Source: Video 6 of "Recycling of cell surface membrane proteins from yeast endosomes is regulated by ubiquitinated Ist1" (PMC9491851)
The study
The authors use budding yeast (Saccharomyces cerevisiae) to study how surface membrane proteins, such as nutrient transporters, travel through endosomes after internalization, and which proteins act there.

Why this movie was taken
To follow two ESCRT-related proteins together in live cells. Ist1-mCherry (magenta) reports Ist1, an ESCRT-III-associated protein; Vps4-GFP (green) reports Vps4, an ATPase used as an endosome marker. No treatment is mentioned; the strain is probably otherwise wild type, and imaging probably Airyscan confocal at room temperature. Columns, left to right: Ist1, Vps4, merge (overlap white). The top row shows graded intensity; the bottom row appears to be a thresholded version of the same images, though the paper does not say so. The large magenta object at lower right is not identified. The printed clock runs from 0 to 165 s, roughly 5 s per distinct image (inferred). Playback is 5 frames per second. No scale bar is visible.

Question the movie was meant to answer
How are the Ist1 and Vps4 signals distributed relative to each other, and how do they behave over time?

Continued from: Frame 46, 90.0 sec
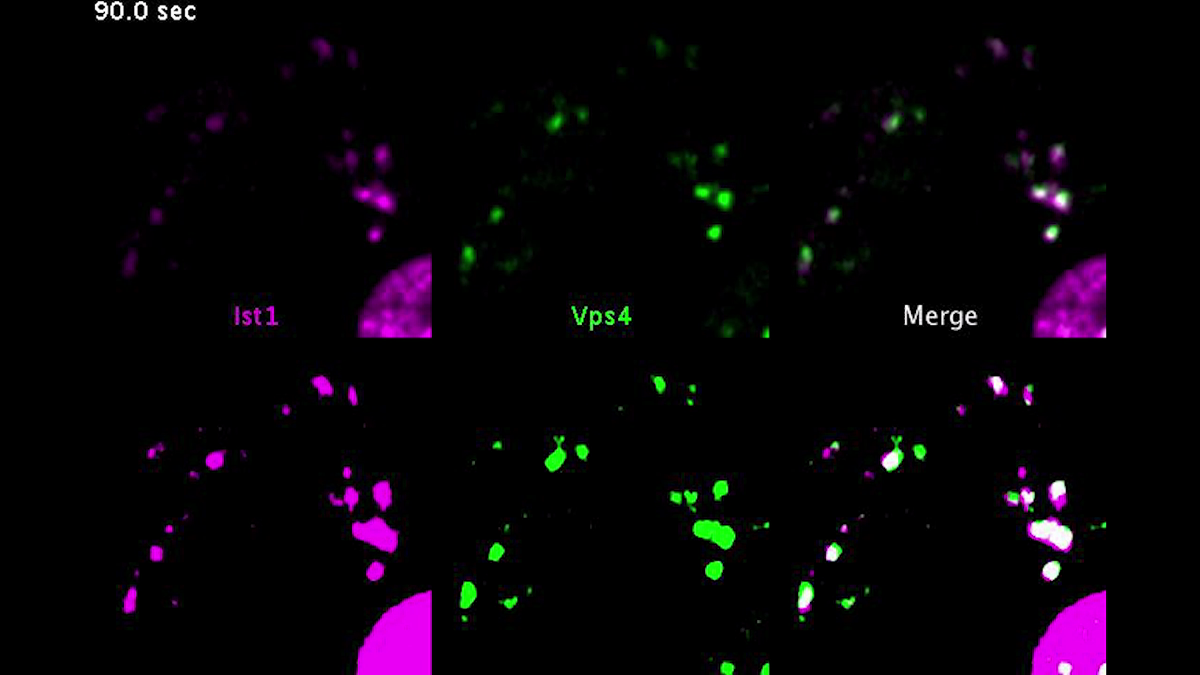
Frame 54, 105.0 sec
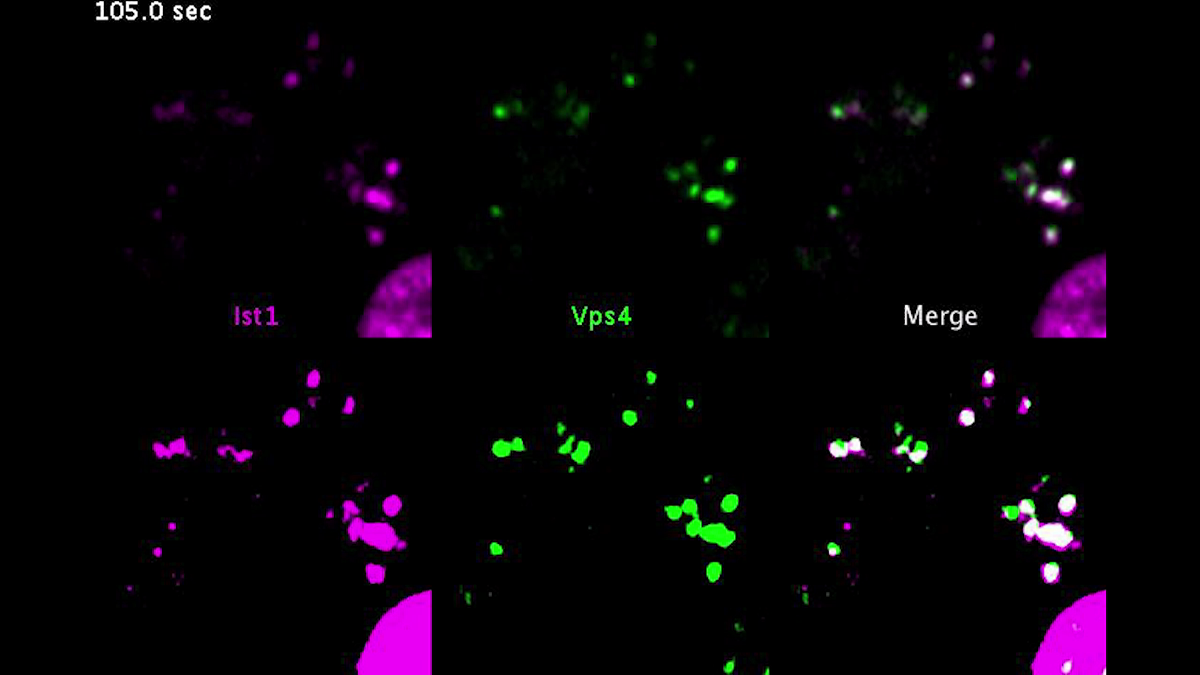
The brightest endosomes stay close to each other, and each keeps both Ist1 and Vps4 as it shifts. The two lobes of the main cluster pull into a dumbbell by 95 s and then draw together again. By 105 s one compact, bright body has a smaller one at its side, reaching toward two neighbouring endosomes. The endosome beneath it hardly changes, so shared occupancy can persist while neighbours rearrange.

The forked Vps4 extension is gone by 95 s. Its parent body then gives way to two bodies and finally a dim, irregular group, which looks more like several endosomes loosening than a lasting tubule. Beside it, a faint pair becomes a brighter shared body, then two touching parts, one richer in Vps4 and the other relatively richer in Ist1.

The compact endosome that had nearly vanished at 90 s is back in almost the same place by 95 s, with both proteins, and Vps4 is near its earlier level by 100 s. An excursion out of focus or a rapid cycle of release and reassembly would look alike. The far group fades in both markers, by dispersing out of focus or losing both proteins.

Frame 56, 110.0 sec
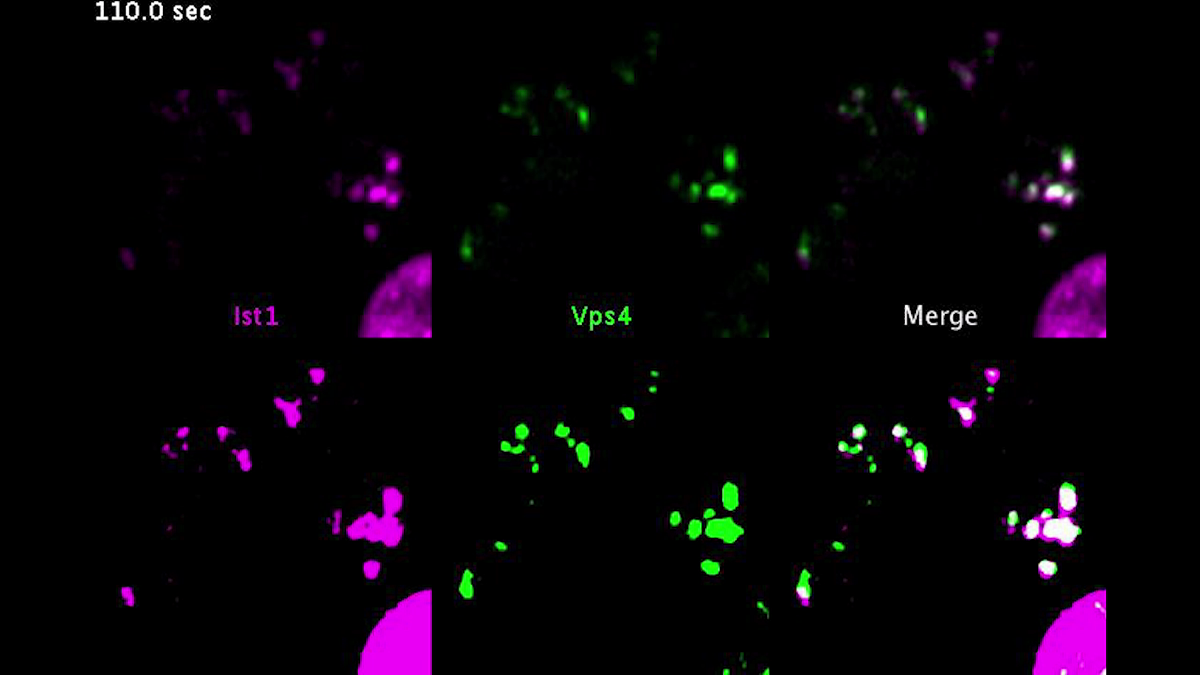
Most endosomes still carry both Ist1 and Vps4 as they regroup, but their outlines match less closely than at 105 s. The compact endosome that had faded and returned was round and well matched; now its Ist1 is forked while Vps4 is confined to a smaller central spot. Ist1 has dropped by about a third and Vps4 by more than half, so part of the mismatch is weak Vps4 falling below the display cut. Ist1 could mark short tubules, in line with its link to tubules in mammalian cells, but small neighbours would look similar.

The touching pair scatters into small, dim bodies, so its two parts were probably clustered endosomes rather than lasting domains. The irregular group beside it resolves into a round and an elongated body. In the far group, an elongated endosome returns with Vps4 toward one end and Ist1 toward the other, by moving into focus or by fresh recruitment of both.

The main cluster holds together. Its upper neighbour lengthens, with Vps4 displaced from Ist1 in the same direction as in the far group, so motion between exposures or the small channel offset may contribute, though neither readily explains the fork.

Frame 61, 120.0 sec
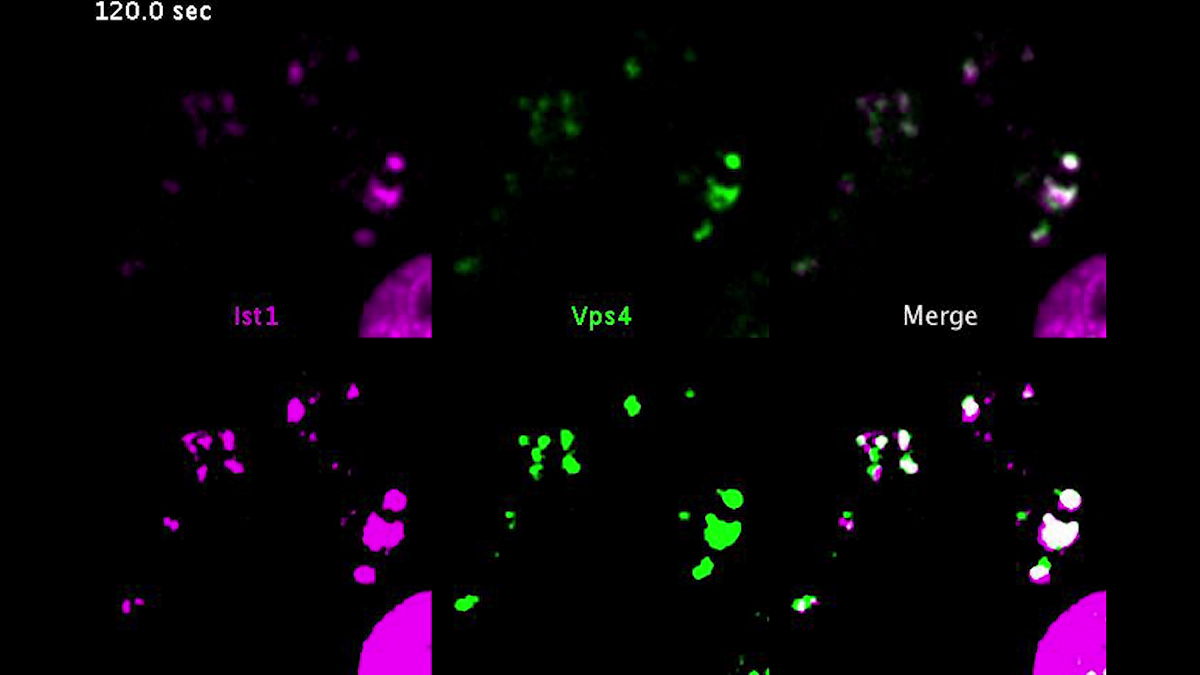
The endosomes pull closer together in the main cluster, and Ist1 and Vps4 follow each other through the rearrangement. Its side bodies draw in by 115 s, and by 120 s both proteins lie in one compact, cup-shaped group, probably several endosomes packed around a curve, though fusion cannot be excluded. Its elongated upper neighbour rounds up and regains a close match. The Vps4 displacement there was therefore temporary, as was the one in the far group, whose endosome is compact in both by 115 s before becoming a dim pair. Beneath the cluster, Vps4 now extends toward it while Ist1 stays rounder and offset.

The forked Ist1 shape is gone by 115 s, leaving a compact endosome carrying both proteins and a few small, mostly Ist1 spots nearby. This weakens my tubule reading, although a brief tubule that retracted or broke up remains possible. The dim bodies first line up in an arc, then regroup into a tighter patch with uneven Ist1-to-Vps4 balance, still suggesting separate endosomes moving past one another.

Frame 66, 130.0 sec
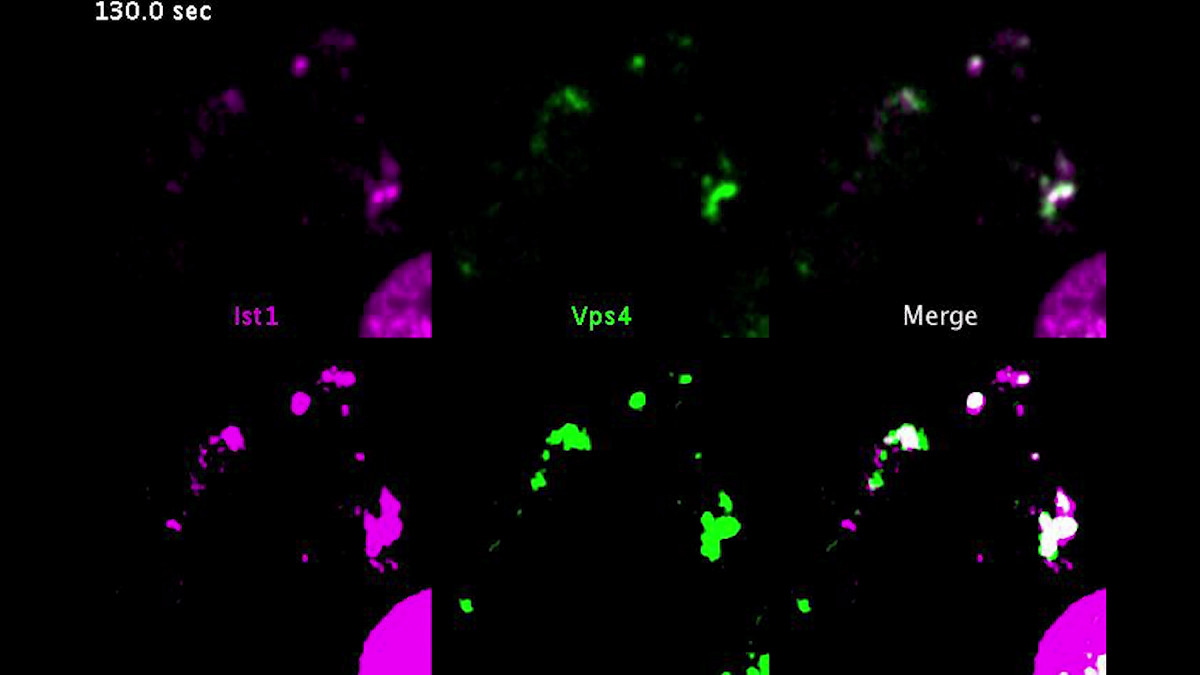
The main endosome cluster draws in its neighbours, and Ist1 and Vps4 follow together. The endosome beneath joins its lower edge by 125 s, and by 130 s the upper neighbour, now dimmer and elongated, touches it too. The graded signal still shows separate bright and dim parts, so this is more likely crowding than complete fusion. Ist1 is stronger in the upper part and Vps4 in the lower arm, so the endosomes can keep different ratios while touching.

The patch of dim bodies gathers into one brighter shared body, trailed by small spots along an arc, perhaps bordering a vacuole or the cell edge. The compact endosome beyond it keeps both proteins throughout, while next to it an Ist1-rich body appears with Vps4 only at one end, either a small cluster or an endosome with an Ist1 extension. The far group loses its already faint Ist1 while dim Vps4 persists; fading near the detection limit could explain this without selective Ist1 release.

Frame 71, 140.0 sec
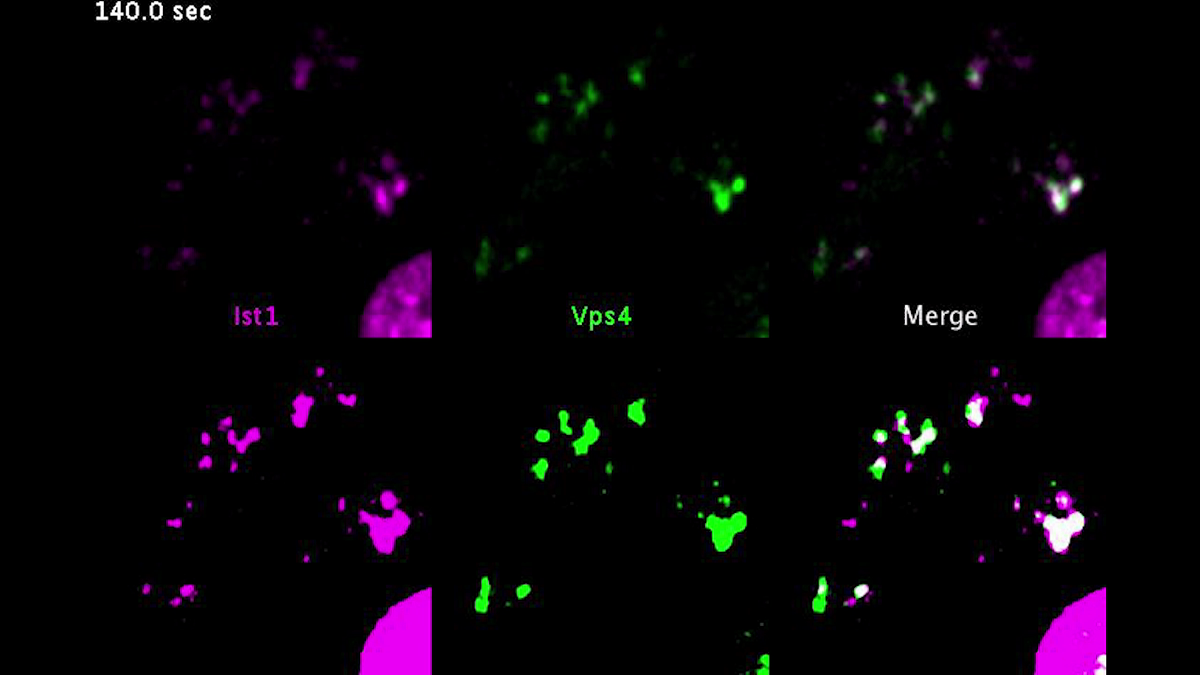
The endosomes regroup again, and the pieces that separate mostly keep both Ist1 and Vps4. The bright shared body in the dim patch stretches into a row by 135 s, its trailing spots partly drawn in, and by 140 s it has scattered into several dimmer bodies. Most carry both proteins in unequal amounts, which fits a loose cluster coming apart better than one endosome dividing.

The main cluster tightens into a bar, then opens into a three-lobed group, both markers following. Its lower arm, earlier richer in Vps4, now has strong Ist1 too, while the upper neighbour pulls away as a small, Ist1-rich body. That supports crowding rather than fusion for that neighbour.

The Ist1-rich body near the compact endosome breaks into small spots by 135 s, as a cluster would. The compact endosome lengthens by 140 s, Ist1 spreading slightly past Vps4. In the far group, two bodies appear and both markers strengthen, Ist1 proportionally more than Vps4. Ist1 may therefore have been regained there, or Ist1-bearing endosomes may have arrived; fading near the detection limit is not the only reading.

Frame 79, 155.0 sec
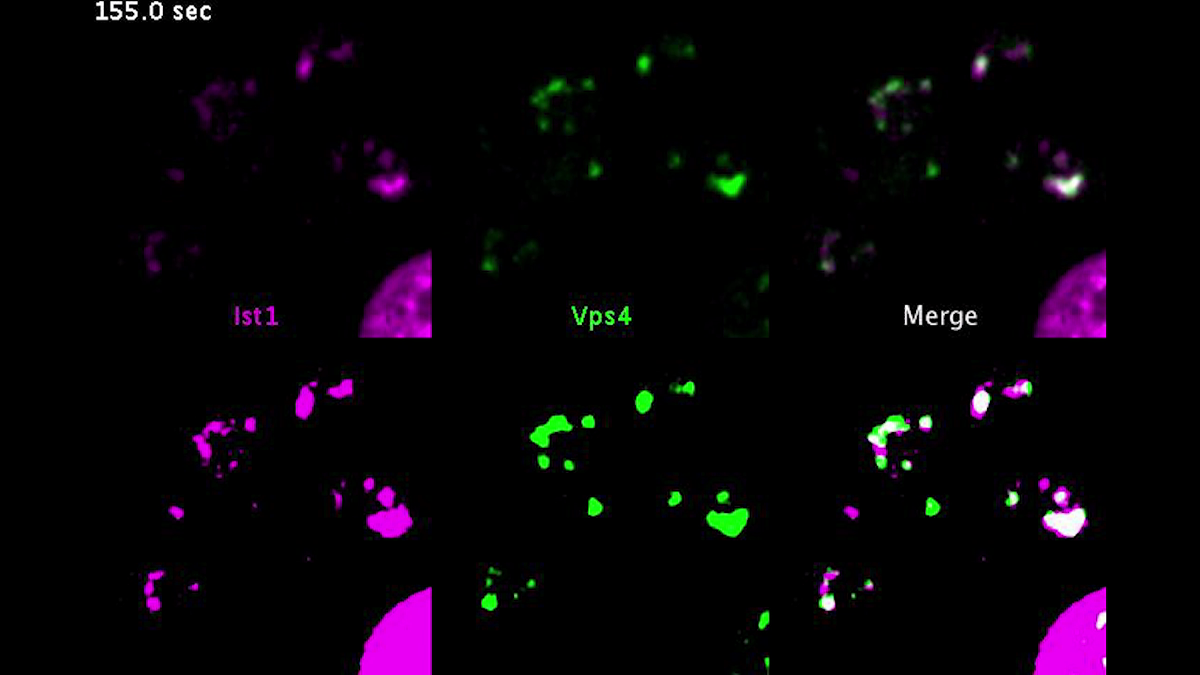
The endosomes of the dim patch spread into a ring, and most keep both Ist1 and Vps4. By 150 s about six separate bodies surround a dark centre, at a ring width of four to five endosome widths, and by 155 s those along one side join into an arc. This supports a loose cluster rather than one dividing endosome. The dark centre was filled with signal from both proteins only 15–30 s earlier, so the ring is probably a passing arrangement rather than the outline of a fixed vacuole.

Smaller structures show less stable ratios. The Ist1-rich body beside the compact endosome gains clear Vps4 by 150 s, through recruitment or the arrival of a Vps4-bearing neighbour. Conversely, a spot between the patch and the main cluster carries both at 150 s; by 155 s its Vps4 has risen by half while Ist1 has gone, with no Ist1 spot nearby. Ist1 release, or replacement by a Vps4-bearing neighbour, would fit. A dim Ist1 spot beyond the patch stays without detectable Vps4 throughout this interval.

The main cluster flattens from three lobes into a shallow cup, both markers following, while its Ist1-rich upper neighbour touches it at 150 s and separates again.

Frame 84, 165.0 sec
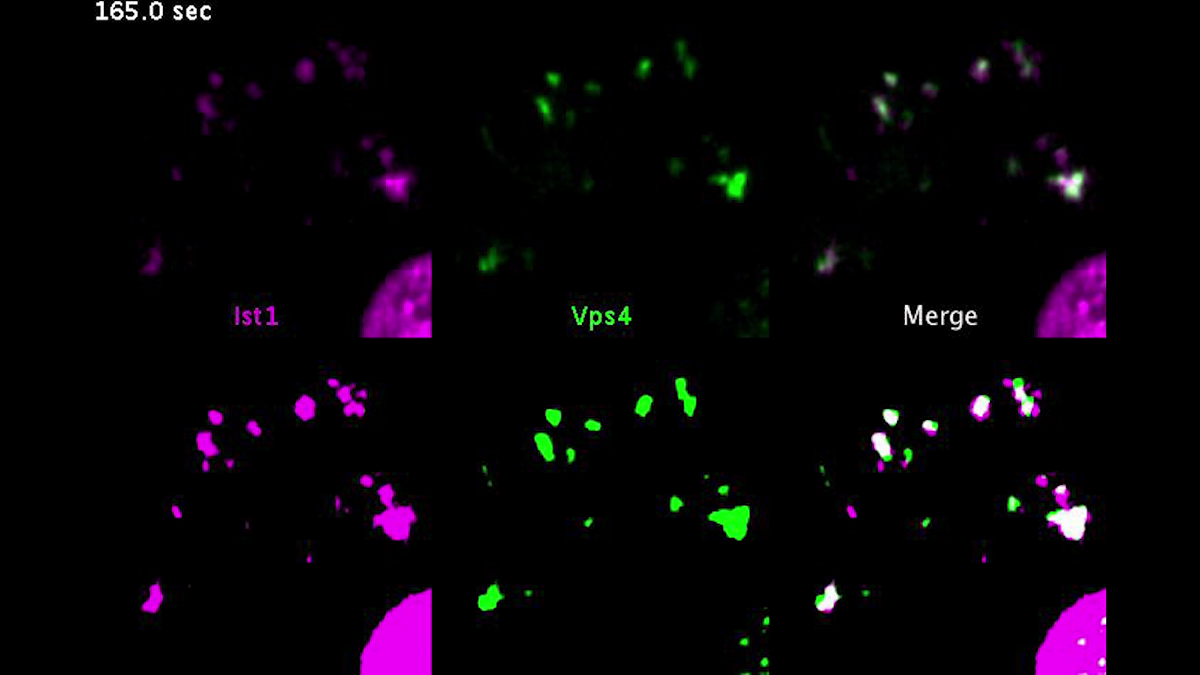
The endosomes end the movie as they began, regrouping within seconds while most keep both Ist1 and Vps4. The arc of the ring splits by 160 s into an elongated body and a rounder one, each carrying both proteins, and the elongated one then shortens. That fits touching endosomes separating, though fission is possible. The far group lines up and then compacts into one shared body.

The spot between patch and main cluster regains more than half its Ist1 at 160 s, then dims in both and leaves only faint Vps4. Its Vps4 had stayed strong throughout the Ist1 dip, so Ist1 probably fluctuated on or around a Vps4-bearing endosome, by exchange or a passing neighbour. Beyond the compact endosome, small Ist1 patches flank a Vps4 bar, perhaps separate domains or small neighbours. The main cluster becomes three-pronged in both markers. The dim Ist1 spot has held almost the same place for much of the movie, with Vps4 detectable there only at times, most recently at 120–125 s.

Overall, Ist1 and Vps4 largely share moving compartments, but their local ratios vary, and in two cells they drifted in opposite directions. This alone does not show direct binding or what Ist1 does there.

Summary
In yeast endosomes, ESCRT-III filaments help bud surface-protein cargo into the lumen, and Vps4 removes subunits so the filaments remodel. Ist1 binds Vps4 and, in other work, tunes its activity. Here the two proteins lay on bright endosomes in at least four separate groups, probably one per cell, and each group regrouped within seconds. The isolated endosome, bright at 0 s, gave way to smaller bodies by 30 s, most carrying both proteins. In another cell, a cluster brightened in both by 50–55 s and stayed the brightest. It became a bar at 80 s, two joined lobes by 90 s, a cup at 120 s and a three-pronged group at 165 s, with both markers following. Around it the Ist1-to-Vps4 signal ratio fell from about 2 to about 1 in the first 70 s and stayed there, because Vps4 rose more than Ist1. In the cell of the bent cluster the ratio rose from about 1 to 1.5–1.7, because Vps4 fell more. Most small local imbalances were brief. Around 150 s, about six dimmer bodies formed a passing ring. Clustering, separation, movement through focus and rapid protein exchange could all contribute; fusion and fission remain possible.

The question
The movie answers the question partly. It shows clearly that Ist1 and Vps4 largely share endosomes and move together: over 90% of sizeable bodies carry both, and about 70% of the thresholded area of each marker overlaps the other, against about 11% when one is shifted sideways. The two signals match best at the same time point (correlation about 0.78, falling to about 0.6 one 5-s step away). Overlap is incomplete: only about a fifth of the small spots carry both. A small constant channel offset explains many thin fringes but not the larger separations, and intensity ratios also change. The movie cannot settle whether imbalances are stable domains, neighbouring endosomes, exchange or motion between exposures. Thresholding exaggerates the mismatch of faint spots and hides intensity ratios. Direct binding, dependence of one protein on the other, and Ist1's role are not tested.

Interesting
1. Balance drifted over tens of seconds, in opposite directions in two cells. Bleaching should act alike in all cells, so this probably reflects recruitment, loss or movement of endosomes with different contents. In yeast, ESCRT-III subunits and Vps4 exchange stochastically on endosomes in correlated events lasting 3–45 s (PMC5665648). Single endosomes hinted at an order: one lost most of its Vps4 at 85 s, before its Ist1. Confidence is moderate for the drift and low for the order. Volumetric tracking with linear intensities would test both.

2. Endosomes may touch while keeping different contents. At 130 s the crowded main cluster was richer in Ist1 above and in Vps4 below, and its Ist1-rich upper neighbour later separated. This could mean tethering without mixing; I am moderately confident of the crowding. Fast volumetric imaging with a membrane or lumenal marker would distinguish it from fusion.

3. A dim Ist1 spot stayed near one place for much of the movie, although it was lost from about 25 to 50 s. Vps4 appeared there only at times, such as 10–15, 85–90 and 120–125 s, and was not detected from 130 s on. It could be an endosome visited intermittently by Vps4, or a separate Ist1 pool passed by Vps4-bearing neighbours. Confidence is low to moderate. Swapped tags, more sensitive imaging and a third marker, such as Snf7, would help.

